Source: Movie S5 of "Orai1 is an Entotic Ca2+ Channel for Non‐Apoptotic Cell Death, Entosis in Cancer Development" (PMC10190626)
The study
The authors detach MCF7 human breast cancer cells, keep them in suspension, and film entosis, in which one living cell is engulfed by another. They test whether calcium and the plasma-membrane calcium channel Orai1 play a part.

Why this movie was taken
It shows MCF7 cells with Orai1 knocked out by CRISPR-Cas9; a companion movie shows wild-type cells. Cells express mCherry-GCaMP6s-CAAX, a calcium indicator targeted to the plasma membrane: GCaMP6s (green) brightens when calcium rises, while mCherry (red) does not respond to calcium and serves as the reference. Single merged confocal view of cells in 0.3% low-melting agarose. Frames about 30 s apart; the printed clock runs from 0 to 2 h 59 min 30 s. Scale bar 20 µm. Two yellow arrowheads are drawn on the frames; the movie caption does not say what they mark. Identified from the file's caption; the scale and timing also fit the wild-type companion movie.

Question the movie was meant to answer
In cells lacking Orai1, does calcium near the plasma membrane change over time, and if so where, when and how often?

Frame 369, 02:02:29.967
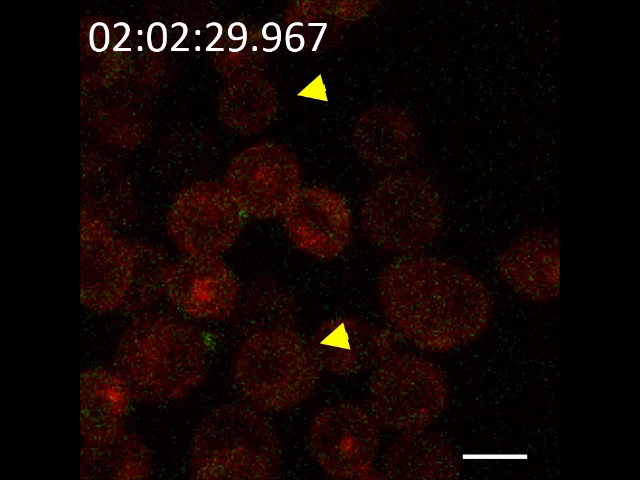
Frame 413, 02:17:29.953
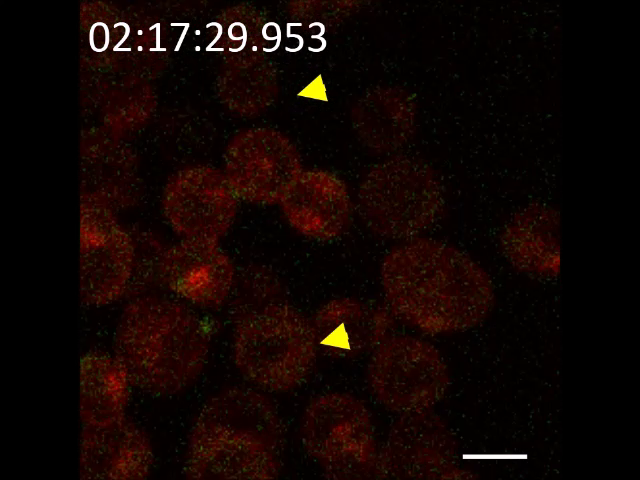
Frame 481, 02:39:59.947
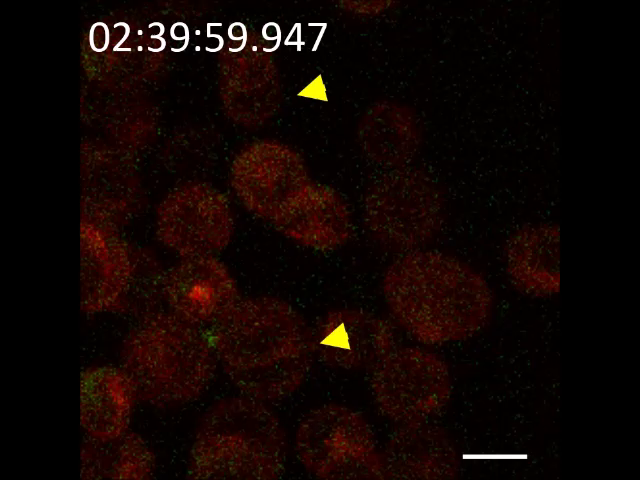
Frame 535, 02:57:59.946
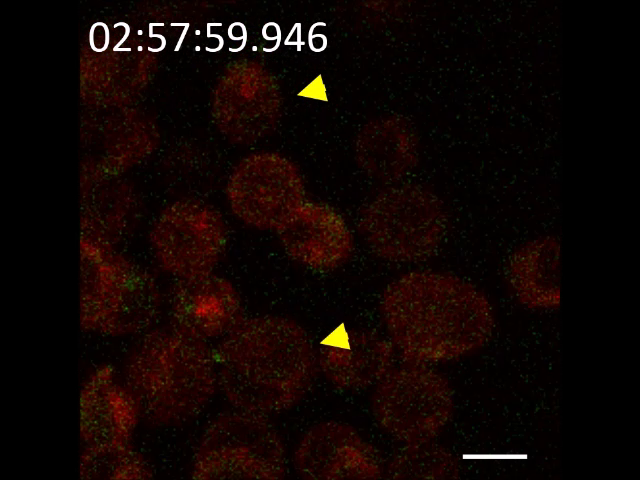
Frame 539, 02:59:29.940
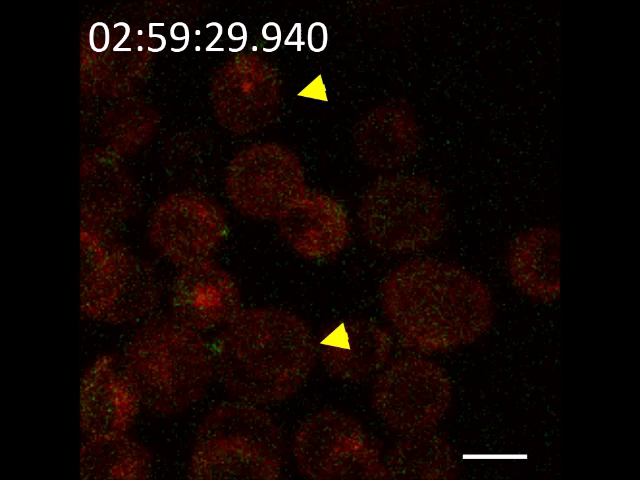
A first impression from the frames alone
Apparent engulfment proceeds without Orai1, with a bowed boundary and a crescent-shaped host interior. Seen: two outlines become one rounded outline. A curved mCherry-rich boundary bows into the lower cell, whose dark interior changes from round to a crescent on the far side and stays so. Established: in entosis the stiffer inner cell indents its host and displaces the host nucleus. Inference: invasion can probably begin and advance without Orai1 and without frequent detectable calcium rises. Complete enclosure is not shown, and depth overlap remains possible.

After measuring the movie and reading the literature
Cancer cell pushes into neighbour without Orai1
In one pair of breast cancer cells from a line lacking the Orai1 calcium channel, one cell visibly pushes into its neighbour and flattens the neighbour's dark centre, which fits the source paper's own report that such engulfment is reduced but not abolished.

Entosis is the active entry of one living cell into another. The first reader saw it in cells lacking Orai1, with a crescent in the host.

The limits come first. One optical plane cannot show closure, no dye marks the nucleus, and the filmed cells were not individually genotyped. The full shape change is seen in 1 of 2 arrowed knockout pairs. The other pair merges but is hidden by the clock.

In that one pair it is real. A third of the frames are repeats; averages of unique images give a clear sequence. A dim cell rests on a brighter one until about 135 min. Over 15 min the boundary bows into the lower cell and the pair rounds up, from 134 by 82 to 106 by 99 pixels, at similar area. The host's dark interior flattens from about 0.85 to 0.3 and moves to the far side. Two cells not visibly invaded also reach 0.42-0.49 at times, so the low ratio alone proves little; the steady fall with the moving boundary is the evidence. The boundary lasts until about 175 min, then blurs.

Detected calcium is sparse. From 90 to 180 min the invader has one peak, at 119 min, and the host none. Rises below about 54% in the host and 86% in the invader would be missed, so calcium-free invasion is not shown.

The best reading is ordinary entosis. Both arrowed wild-type pairs form similar shapes, and crescent host nuclei are a recognised hallmark. Depth overlap fits the progressive deformation poorly, and fusion fits poorly with a boundary lasting half an hour.

The source paper already holds the conclusion. Knockout lowers entosis from about 40% to 15-20% without abolishing it, and the authors call Orai1 oscillations 'not absolutely essential'. Figure 3F plots a knockout pair with one invader peak 37 min before complete internalisation. Here the peak at 119 min would put completion at 156 min, when the pair is round; this is probably, but not certainly, the plotted pair. Blots, sequences and staining support loss of Orai1 in the clones, although the caption does not name the clone.

New is only the shape measurement of one pair. The change took about 16 min, against roughly 30 and 8 min by eye in two wild-type pairs, and published engulfment times are wide. That cannot separate an effect on starting from one on pace. The finding is correct and ordinary.

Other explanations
1. Stacked cells overlapping in depth without invasion, about 6%. For: one plane, and the upper part brightens. Against: progressive deformation of the host interior, one round outline, no comparable step in two reference cells at 144-150 min. A z-stack is needed and absent.
2. Cell fusion, about 4%. For: brightness evens out while the mean stays constant, and the boundary blurs at the end. Against: a bright boundary from about 145 to 175 min; sharpness elsewhere falls in the last frames, though unevenly.
3. Partial invasion that stalls or reverses after the movie: not excluded.
4. Filmed cells retain Orai1, about 2-5%. Against: blot, sequences and staining of the clones. The caption does not name the clone; Figure 3F labels KO#2 (1-nt deletion).

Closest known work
PMC10190626 (source, opened): nearest. Same cells and same conclusion, reduced but persisting KO entosis with rare calcium peaks. Left as new: only the shape measurements of one pair.
PMC10907354 (opened at passages): review; outer-cell nucleus crescent- or sickle-shaped; no Orai1 loss.
PMC11059358 (opened at passages): review; stiffer ROCK-driven inner cell enters a more deformable host; cites the source for calcium and MLCK.
PMC7563411, PMC12523579 (abstracts only): crescent host nucleus as a hallmark.

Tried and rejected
Unbounded void segmentation leaked into the background; replaced by a closed-threshold version. First calcium test started after 119 min and so lacked its positive control; rerun over 90-180 min with the control included. Whole-field brightening: rejected, two reference cells flat. Calcium peaks at 8, 44 and 46.5 min not relied on: that at 44 min is shared by host, invader and another cell as the image recovers from a dim period, the other two are in the invader well before invasion and were not followed up. Late green rises in the upper KO pair (177-179.5 min) vanish in the green/red ratio and lie beside the clock.

